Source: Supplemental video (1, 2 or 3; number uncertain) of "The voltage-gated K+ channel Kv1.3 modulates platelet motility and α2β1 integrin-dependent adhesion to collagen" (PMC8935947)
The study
The authors compare platelets from wild-type mice and from mice lacking the voltage-gated potassium channel Kv1.3, and test aggregation, secretion, adhesion to collagen and other surfaces, shape, movement, thrombus formation and lifespan.

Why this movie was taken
It belongs to the platelet motility experiments. Washed mouse platelets were stained with FM1-43, a lipophilic dye (shown in grey; excited at 488 nm, emission 550-650 nm), and placed on a coverslip coated with fibrillar collagen, without flow. They were imaged on a confocal microscope with a 60x oil lens during a 30-minute exposure to the collagen. There is a single panel. The file does not say whether these platelets are wild-type or Kv1.3-deficient; the set includes both. The collagen is not described as separately labelled. Frame interval, the part of the 30 minutes shown, and scale are not given; there are 45 frames and no printed clock or scale bar.

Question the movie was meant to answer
How do platelets move, change shape and interact with collagen fibres when they meet a collagen-coated surface?

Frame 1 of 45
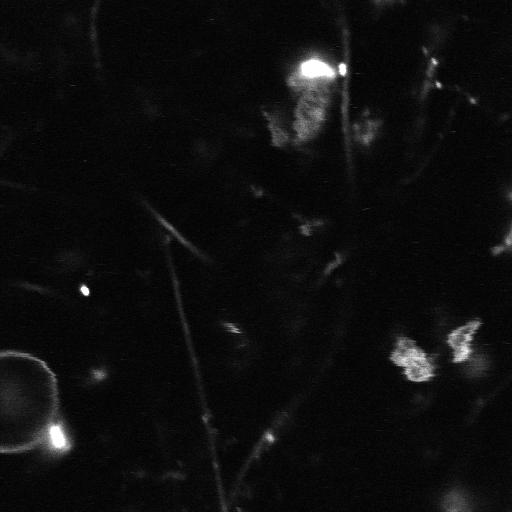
Mouse platelets are meeting fibrillar collagen, the matrix they normally encounter only when a vessel wall is torn. From other work, integrin α2β1 holds them to the fibres while GPVI clusters and signals through Syk and PLCγ2 to raise calcium. Calcium then drives granule release, integrin activation and actin-based spreading. Kv1.3 sets the resting potential by letting potassium out, and a negative membrane favours calcium entry (PMC8437091), so the experiment asks whether losing the channel changes movement and shape. This file's genotype is unknown.

FM1-43 marks membrane. Several platelets, such as the neighbouring pair in the close-up, have ragged outlines and folded internal texture. Their edges are broken from one scan line to the next, so they are probably loose cells moving during the scan, and attachment or spreading cannot be claimed. Long thin strands are probably collagen fibres, visible through adsorbed dye or membrane; small bright spots on them may be platelet fragments or vesicles. One intensely stained body sits beside a fibre above dimmer, ragged material, perhaps other platelets held near it.

At one edge, a large, smooth, thin-walled round cell abuts a bright compact body. It is about twice as wide as a broad-facing platelet and shows no internal membrane, so it is probably a red cell carried over from the blood; the study's other movies contain round cells of the same relative size. A very large platelet balloon is less likely.

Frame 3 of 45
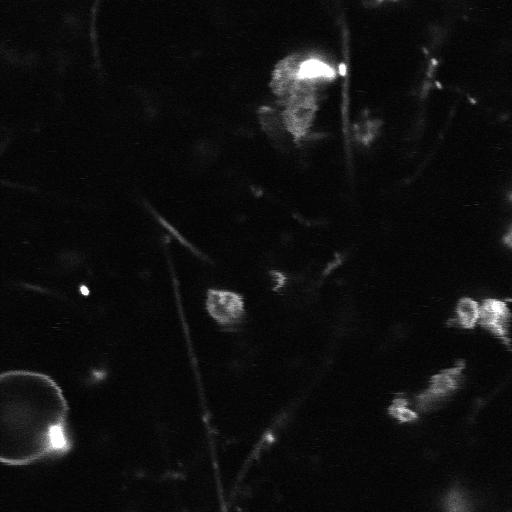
Most platelets here are still mobile and at best loosely held, while the collagen is a fixed scaffold. The neighbouring pair is gone from its place, and platelets with different outlines now lie nearby, though I cannot match them one to one. A rounded platelet has come into focus beside the long fibre, where there was only a faint blur one frame earlier, so it probably settled from the fluid above. Its membrane rim and textured interior fit the surface membrane plus the open canalicular system, which FM1-43 can reach from outside.

Such jumps suggest drift and tumbling on few adhesive bonds, not crawling.

The dim material beneath the intensely stained body also rearranges each frame, more like tethered or trapped platelets than one cell's stable lamella. The probable red cell shifts while its compact neighbour stays put, as an unattached cell lying against a fixed body would.

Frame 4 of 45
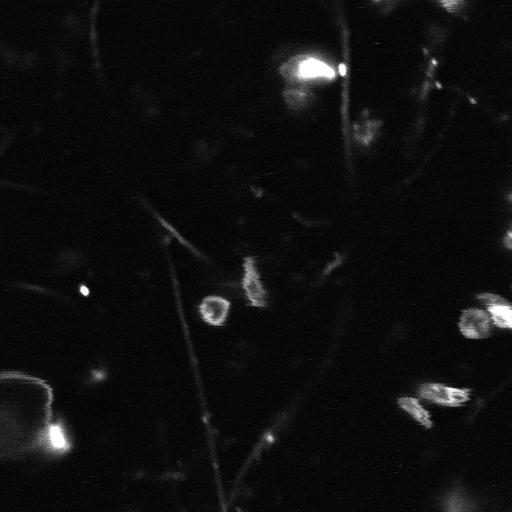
Most of the free platelets are probably still resting discs, tumbling rather than spreading. Near the field's edge, two platelets that looked ragged now appear as narrow ovals, and a neighbour shows a broad round face. A disc turning between edge-on and face-on would give both shapes, much faster than actin could rebuild a cell, though motion during the scan still roughens their outlines. The platelet beside the long fibre has barely moved but now shows a clear membrane ring with a dimmer centre, so it may be rocking on a few bonds or shifting in depth. An elongated platelet has arrived beside it.

By contrast, the dim, ragged platelet-like patch against the upper fibre keeps its place and shape, as expected of firm adhesion. Much of the material below the intensely stained body has gone, so it was not part of a stable spread cell. The probable red cell's wall is displaced and bent to a corner where it meets its fixed compact neighbour, which fits a soft cell drifting against an obstacle.

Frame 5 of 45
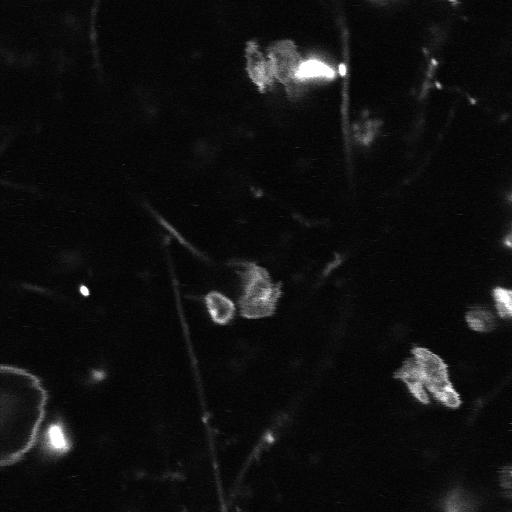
The loosely held platelets are still tumbling, but some now meet one another, the contact from which an aggregate could grow. The two narrow platelets have been replaced by one larger body with two blunt lobes, probably the same pair overlapping. Lasting cohesion would need activated integrin αIIbβ3 bridged by fibrinogen; a passing collision would look the same in one frame, and the lobes need not be pseudopods.

The elongated platelet near the long fibre now shows a broad, textured face, as a turning disc would, although spreading is not excluded. Its ring-like neighbour has barely moved, and a faint strand now runs from it toward the fibre. This could be a membrane tether or filopodium reaching for collagen, or a thin fibril coming into view. Another ragged platelet has arrived at the loose group beside the intensely stained body.

The probable red cell has pulled clear of its compact neighbour in this plane, so the two are not stuck together.

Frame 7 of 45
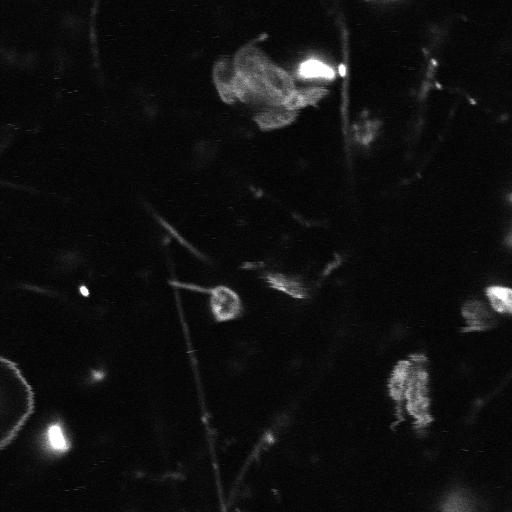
The ring-like platelet now reaches the collagen with a thin process. The faint strand has become a distinct line running from its membrane to the long fibre. It shifts with the cell while its far end stays near the fibre, so an independent fibril is unlikely. It is probably a filopodium pushed out by bundled actin or a membrane tether pulled from the cell. Its clearer appearance may be partly focus, so growth is unproven, and the fibre itself keeps its line, so nothing yet shows that the process is pulling on it.

The neighbouring broad platelet narrows to a streak, as expected of a thin disc tipping edge-on, which argues against stable spreading. The two-lobed pair resolves into two bodies that stay side by side as they turn, favouring cohesion over a passing collision; one trails a thin process.

Beside the intensely stained body, the loose group now shows several overlapping outlines and a thin projection. Platelets are probably gathering there, though reorientation into focus could also enlarge it. The probable red cell drifts farther from its fixed neighbour.

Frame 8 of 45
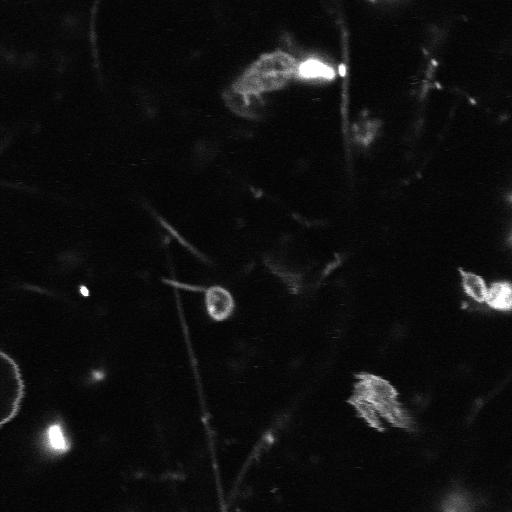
The ring-like platelet's process is probably a stiff filopodium supported by bundled actin. As the cell shifts toward the fibre, the process moves with it at nearly the same length, and its tip now passes beyond the fibre. A slack membrane tether anchored at the fibre should have shortened or folded. The fibre has not bent, so the process may only cross it, or slide along it on brief α2β1 bonds.

The paired platelets shift and turn together again, which further supports cohesion. At the field's edge opposite the red cell, a platelet that was a smear now shows a clear membrane outline with one pointed end, touching an intensely stained neighbour. The point could be a short filopodium or a tilted disc.

The group beside the intensely stained body has contracted to an elongated mass meeting that body, so its earlier enlargement was at least partly reorientation, not steady recruitment.

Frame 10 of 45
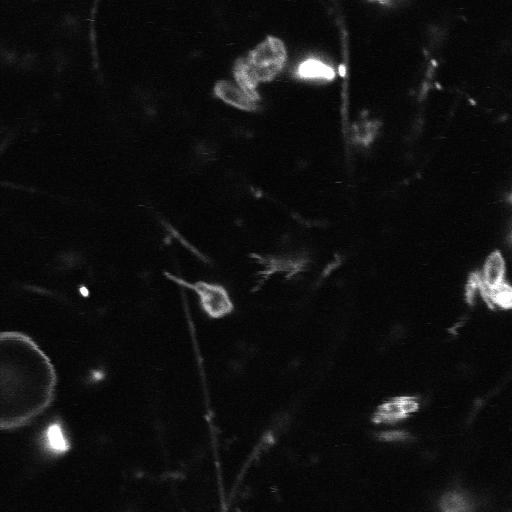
The ring-like platelet now seems mechanically coupled to the long collagen fibre. Its rounded body has drawn into a taper that runs into a shorter free process, while the tip, still just past the fibre, moves little. Over the same step the middle of the fibre bows toward the cell by about a quarter of a platelet's width, although its lower end and a neighbouring fibre stay put. This weakens my view of a process merely crossing the fibre. α2β1 probably grips collagen while actin and myosin IIA pull, but local fluid motion or body rotation could also explain so small a shift.

The group beside the intensely stained body first splayed, then left it as a connected cluster of about three platelets, so they cohere with one another better than with that body. At the edge opposite the red cell, a second oval platelet joined the pointed one and its bright neighbour, by arrival or by turning into focus. The red cell drifted back near its compact neighbour without joining it.

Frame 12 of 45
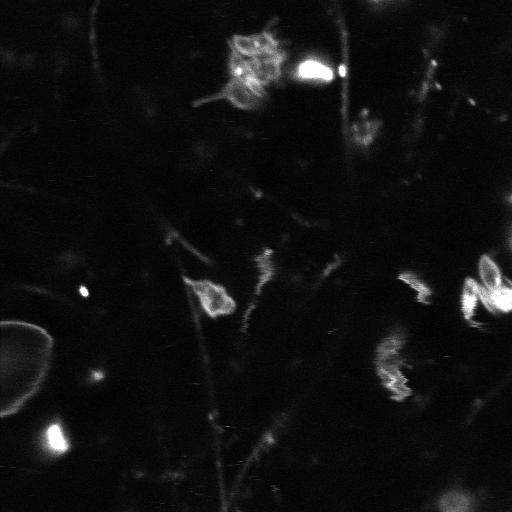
The ring-like platelet is probably pulling on collagen by shortening its process. The process has been drawn almost wholly into a pointed body that now ends at the long fibre, while the cell has hardly moved. The fibre's middle bows further toward the platelet, though its lower end and the neighbouring fibre stay put. This repeated bending strengthens the case for coupling over chance fluid motion. Platelets are known to pull in fibrin through actomyosin-driven filopodia, and something similar through α2β1 could act here.

The cluster beside the intensely stained body has become a compact mass with several membrane outlines. Its arrangement then holds almost unchanged for the first time, suggesting firm cohesion and perhaps attachment to the surface. One projection persists, and a lower platelet has since put out a long process, probably a filopodium, as expected of activation.

The pair in the close-up still tumbles. At the bright body near the edge, platelets swing but keep their bases together, as if attached at one end.

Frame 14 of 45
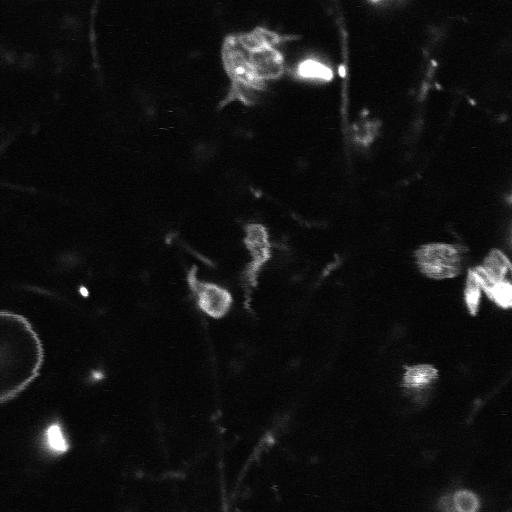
The ring-like platelet keeps drawing the collagen in even as its contact changes shape. The middle of the long fibre now lies more than half a platelet's width from its original line, while its lower end has moved only slightly and a distant parallel fibre has not, so drift of the whole field cannot explain it. Meanwhile the pointed body rounds up and sends out a blunt, curved process from the same side, so pulling does not need one steadily shortening process; body rotation could explain part of the change. The displaced stretch also fades. The cell may be lifting it out of the focal plane through α2β1 and actomyosin, though a slight local focus change would look similar.

The cluster stays in place around one bright internal spot, suggesting attachment, but its outline keeps changing. Its long lower process shortens to a small fork, while another projection swings toward the intensely stained body. Filopodial remodelling or rolling of the cluster would both fit.

In the close-up, a loose platelet shows a broad face near the edge group without clear attachment. It came in separately from the earlier pair, so their fate cannot be read here. At another part of the field's edge, a blur sharpens into a small thin-walled ring, a round body entering or growing into the focal plane.

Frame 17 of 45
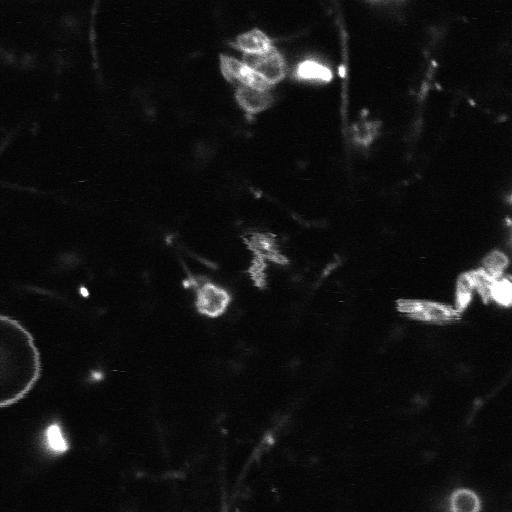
The edge group meets a new platelet, the first step an aggregate needs, though contact alone does not make one. Of the loose platelets tumbling nearby, one turns edge-on, drifts in and touches the tip of a group member. αIIbβ3-fibrinogen bridging would have to follow for it to stay; so far the contact is one frame old.

The cluster loosens into a rosette of at least four membrane outlines around its bright internal spot, so my count of three was low. Its forked lower process gives way to a rounded body, while the projection toward the intensely stained body fades. Platelets are probably swinging on shared contacts rather than spreading.

The ring-like platelet's blunt process briefly forks, then shrinks to a bright bead beside an angular body. A thin line runs from the bead to the spot where the long fibre began, beside the short neighbouring fibre. The rest of the long fibre has almost vanished from its old course, so the line is probably its upper stretch pulled across to the platelet, although a filopodium is not excluded.

The small edge ring has meanwhile widened by roughly a quarter, with a thin wall and darkening centre, either a swelling cell or a sphere settling through the focal plane.

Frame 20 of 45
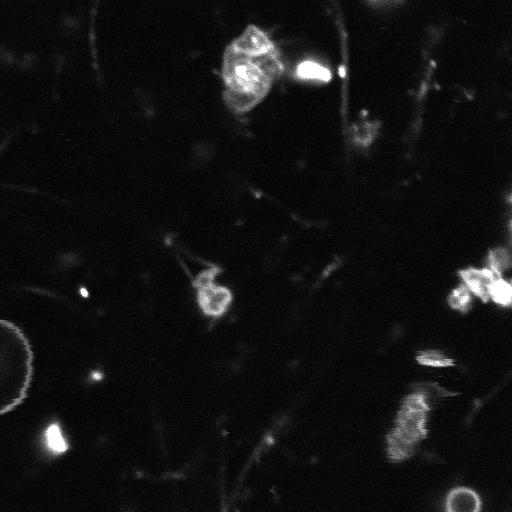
The ring-like platelet is widening its grip on collagen rather than simply retracting. Its small bead gives way to a folded lobe that reaches the free end of the short fibre while keeping contact with the thin line beside it; both strands meet at the same distant spot, where the long fibre began. The line's persistence as the lobe changes favours displaced collagen over a filopodium. Below the cell, only a faint stretch of the long fibre remains in view, now lying under the platelet about three-quarters of a platelet's width from its first course. The body hardly moves, so actin is probably remodelling one flexible, α2β1-anchored side.

The cluster changes from a loose rosette into a compact mass with a smoother shared outline, still showing separate membranes inside. Tightening αIIbβ3 contacts and actomyosin contraction could do this, as could the platelets rotating over one another. A curved upper process appears and then largely goes, so protrusions remain changeable.

At the edge group, the new contact breaks within a frame. The group's own bent member swings and rounds up but stays attached, while the free platelets drift away, probably not yet adhesive enough to join. The small edge ring goes on widening at an even pace.

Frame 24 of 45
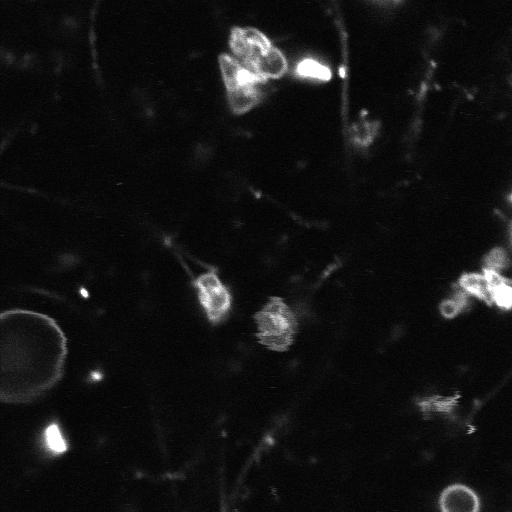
The attached platelets keep reshaping without letting go. The cluster's compaction reverses: over the last two frames a cleft opens between an upper pair and angular lower members, while the bright internal spot still marks where they join. Its tightening was therefore not lasting contraction. A few persistent αIIbβ3 contacts probably let the platelets swing or change shape as actin remodels.

The ring-like platelet grows a pointed tail opposite its fibre contacts and loses it within a few frames, then briefly shows a side spike. Its lobe merges into one elongated body, yet both strands still reach it and meet at the same spot. Short-lived actin protrusions around stable α2β1 grips would explain this, though rotation could mimic some of it. The fibre stays displaced, so the pull is held while the cell changes shape.

At the edge group, one member extends outward into a small ring on a stalk, either a membrane bulge or a platelet seen at a new angle. A free platelet drifts in and out of focus near the ring-like cell without sticking, so collisions alone still do not recruit. The separate small sphere at the field's edge has nearly doubled in width since it became a ring, while fixed specks keep their focus, so swelling is becoming likelier than settling.

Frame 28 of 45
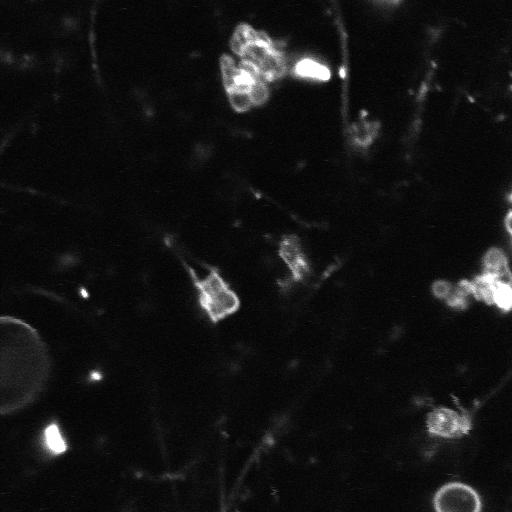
The ring-like platelet is probably spreading between its collagen grips. Over four frames its narrow, folded body widens into an angular one with a thin membrane outline and dimmer centre. Two corners taper into the strands with a concave edge between them, as expected when α2β1 contacts resist cortical tension. Rotation to a broader face remains possible. The side spike comes and goes.

The small sphere at the field's edge widens by a further fifth, to more than twice its first width. It keeps a sharp thin wall and a dark centre, and its growth does not slow as it would if a fixed sphere were approaching its widest section. This favours a procoagulant platelet ballooning as salt and water enter (PMC6012506), although movement in depth and a non-platelet identity are not excluded.

The cluster's angular members become rounder lobes, and a new lobe appears below the bright spot, either a hidden platelet or a bulging membrane. The edge group's small ring disappears and returns beside a second lobe.

One free platelet lingers at another fibre's end and shows thin projections, perhaps a first tether; the one near the ring-like cell still comes and goes.

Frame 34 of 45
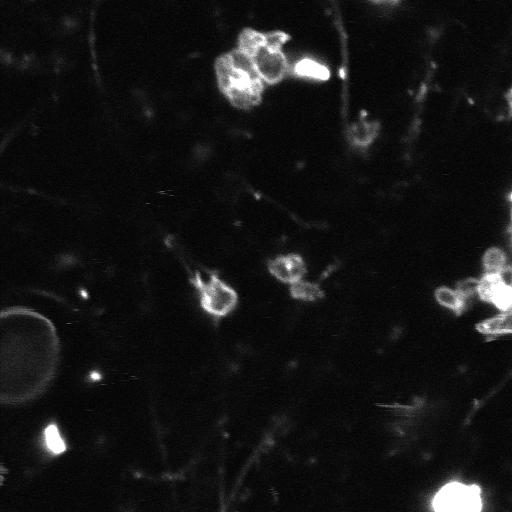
The small sphere at the field's edge abruptly loses its intact-membrane state, the clearest irreversible event so far. It remains a thin ring for one more frame, then fills patchily with FM1-43, gains a lobed outline and stays saturated at almost the same size. Its membrane has probably ruptured or become permeable, letting the dye reach internal membranes. This would fit the end of procoagulant ballooning, though its platelet identity is unproven. Lipid scrambling can also raise FM1-43 binding, but would not by itself explain interior filling. The older intensely stained bodies may likewise be permeabilised cells.

The platelet lingering at a fibre's end drifts away, so my suggested first tether did not hold. The free platelet near the ring-like cell becomes two touching bodies that persist for several frames beside a short fibre, perhaps early cohesion. The ring-like platelet narrows and rounds while keeping its collagen-facing points, so its spreading was not sustained. The cluster remains joined around its bright spot as one member opens into a clear ring.

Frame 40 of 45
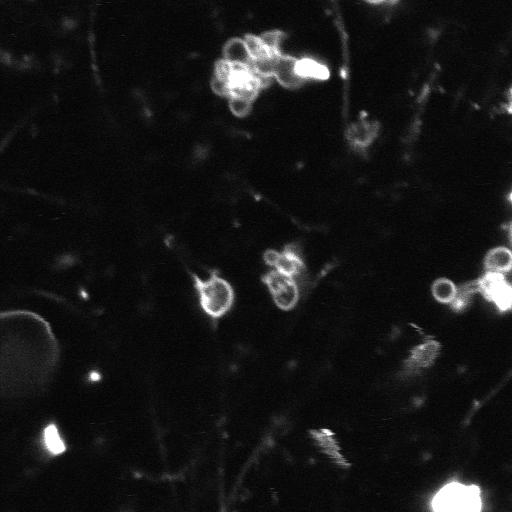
Attached platelets are rounding up while their contacts hold. In the edge group, an oval member becomes a smooth, dark-centred ring on a short stalk by frame 38 and stays so. The cluster likewise shows more round, thin-walled lobes, and the ring-like platelet looks smoother and emptier but keeps its two collagen-facing points. One lobe, on the cluster's side away from the intensely stained body, enlarges in both directions by about a third between frames 35 and 40 as its centre darkens. Sustained calcium could be loosening the cortical actin and letting membrane bulge, as in early procoagulant ballooning. Pseudopod retraction or rotation could still explain the members that only become rounder.

One cluster ring now reaches and overlaps the intensely stained body, renewing a contact that was lost earlier, though overlap in depth cannot be excluded. Near the short fibre, the touching pair stays together and now shows at least three lobes, supporting cohesion, probably through αIIbβ3.

A free platelet briefly trails two thin processes, then goes out of focus, so filopodia, if that is what they are, do not guarantee capture. The permeabilised sphere stays saturated, consistent with irreversible damage.

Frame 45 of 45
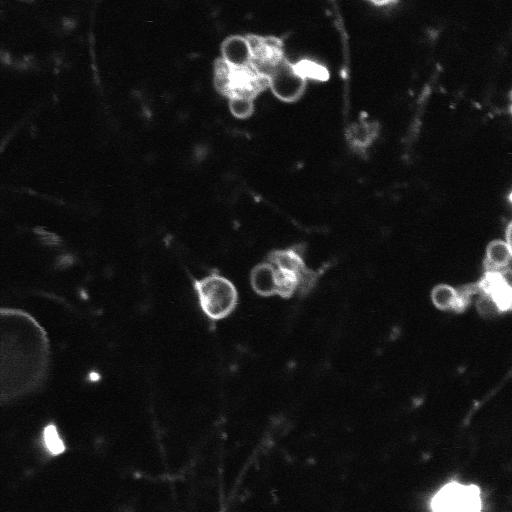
Several attached platelets are now probably swelling into membrane balloons, which supports the procoagulant reading I left open. The cluster's lowest lobe widens by about 30 per cent, and the ring on its far side by a further sixth. The lobe touching the intensely stained body changes from hazy to a dark centre inside a thin FM1-43-stained membrane as it bulges clear of that body, widening by at most a fifth. Fibres and fixed specks stay equally sharp, so a general focus shift is unlikely, although single lobes could be rising or turning. From other work, collagen-stimulated platelets balloon as salt enters and water follows (PMC6012506), and neighbours in an aggregate can do so together (PMC5459805); a phosphatidylserine marker would be needed to confirm it here.

In the group beside the short fibre, a similar dark ring appears abruptly at frame 43 and persists, widening slightly, through either fast ballooning or a platelet swinging into view. The ring-like platelet rounds and its outline gains nearly a fifth in area. Its second corner shrinks to a small bump, while one point still reaches its collagen strand, and a spur on the opposite side continues into the faint lower stretch of the long fibre, which remains kinked toward the cell. The edge group's stalked ring does not grow, so swelling is not uniform.

Free platelets still pass without sticking, one trailing a long process.

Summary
Torn-vessel collagen normally captures platelets through α2β1 and activates them through GPVI, raising calcium that drives integrin activation, actin remodelling and secretion. Here, most platelets first tumbled freely (frames 1-8), and collisions seldom held them. One platelet settled beside a fibre at frame 3, showed a thin process by frame 6 and, from frame 10, pulled the nearby long fibre toward itself. The fibre's middle moved by about three-quarters of a platelet's width by frame 18 and stayed kinked at the cell to the end. The platelet kept reshaping around these contacts and ended rounded with one point still reaching its strand (frame 45). Several platelets formed a cluster by frame 12 that loosened and tightened without separating; a second group persisted at the field's edge, and a third grew beside a short fibre late on. A small sphere at the field's edge more than doubled in width between frames 14 and 29, then filled with FM1-43 at frame 30, probably through membrane failure. By frame 45, attached platelets had become smooth, thin-walled rings, several of them enlarging, probably procoagulant balloons from sustained calcium. The large smooth cell beside a compact bright body is probably a contaminating red cell, not a platelet balloon.

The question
Partly. Unattached platelets drift and tumble rather than crawl (frames 1-8), and most pass collagen or other platelets without sticking. Platelets that do attach stay near their contacts, extend and withdraw processes (frames 6-24), pull fibres in (frames 10-18) and hold them, cohere into groups and finally round up (frames 35-45). I saw no sustained flat spreading and no directed migration. Confidence is limited because collagen is not separately labelled, focus and rotation mimic shape change, and frame interval and scale are missing, so no speeds can be given. Other work links loss of Kv1.3 to fewer filopodia and weaker α2β1-dependent adhesion (PMC8437091), but with one file of unknown genotype this movie says nothing about what Kv1.3 contributes. In the study's two unstained movies, platelets gather into clusters of smooth dark beads along fibres in one, whereas in the other most stay separate discs; neither is labelled by genotype, so they cannot settle it.

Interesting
1. Collagen remodelling by one platelet. The long fibre swings toward the cell after its process touches it, while the fibre's lower end and distant fibres stay put, and by the end it runs from its old upper end through the platelet and down again. Platelets kink and hold fibrin in this way (PMC5668372). I am fairly sure of the displacement, moderately sure that actomyosin and α2β1 cause it. Test with labelled collagen, z-stacks, blebbistatin and α2β1 blockade.

2. Uneven ballooning and membrane failure. Between frames 40 and 45 the cluster's lowest lobe widens by about 30 per cent and another by about a sixth, while the edge group's stalked ring does not grow; separately, the small sphere swells steadily and then fills with dye within one frame. Individual calcium histories may set each fate. I am fairly sure of the sphere's permeabilisation, less sure of its platelet identity. Test with calcium dye, annexin V and an impermeant DNA-independent protein dye, comparing genotypes.

3. Growing bright core in the cluster. A small spot, first seen at frame 11, becomes a broad, intense centre by frame 45, but not steadily: the bright area is already large when the cluster compacts at frame 20 and shrinks as it loosens. Packed membranes therefore explain at least part of it; lipid scrambling, or dye reaching granule membranes during secretion, could add to it. Low confidence. Test with P-selectin imaging and secretion-deficient Munc13-4-null platelets.

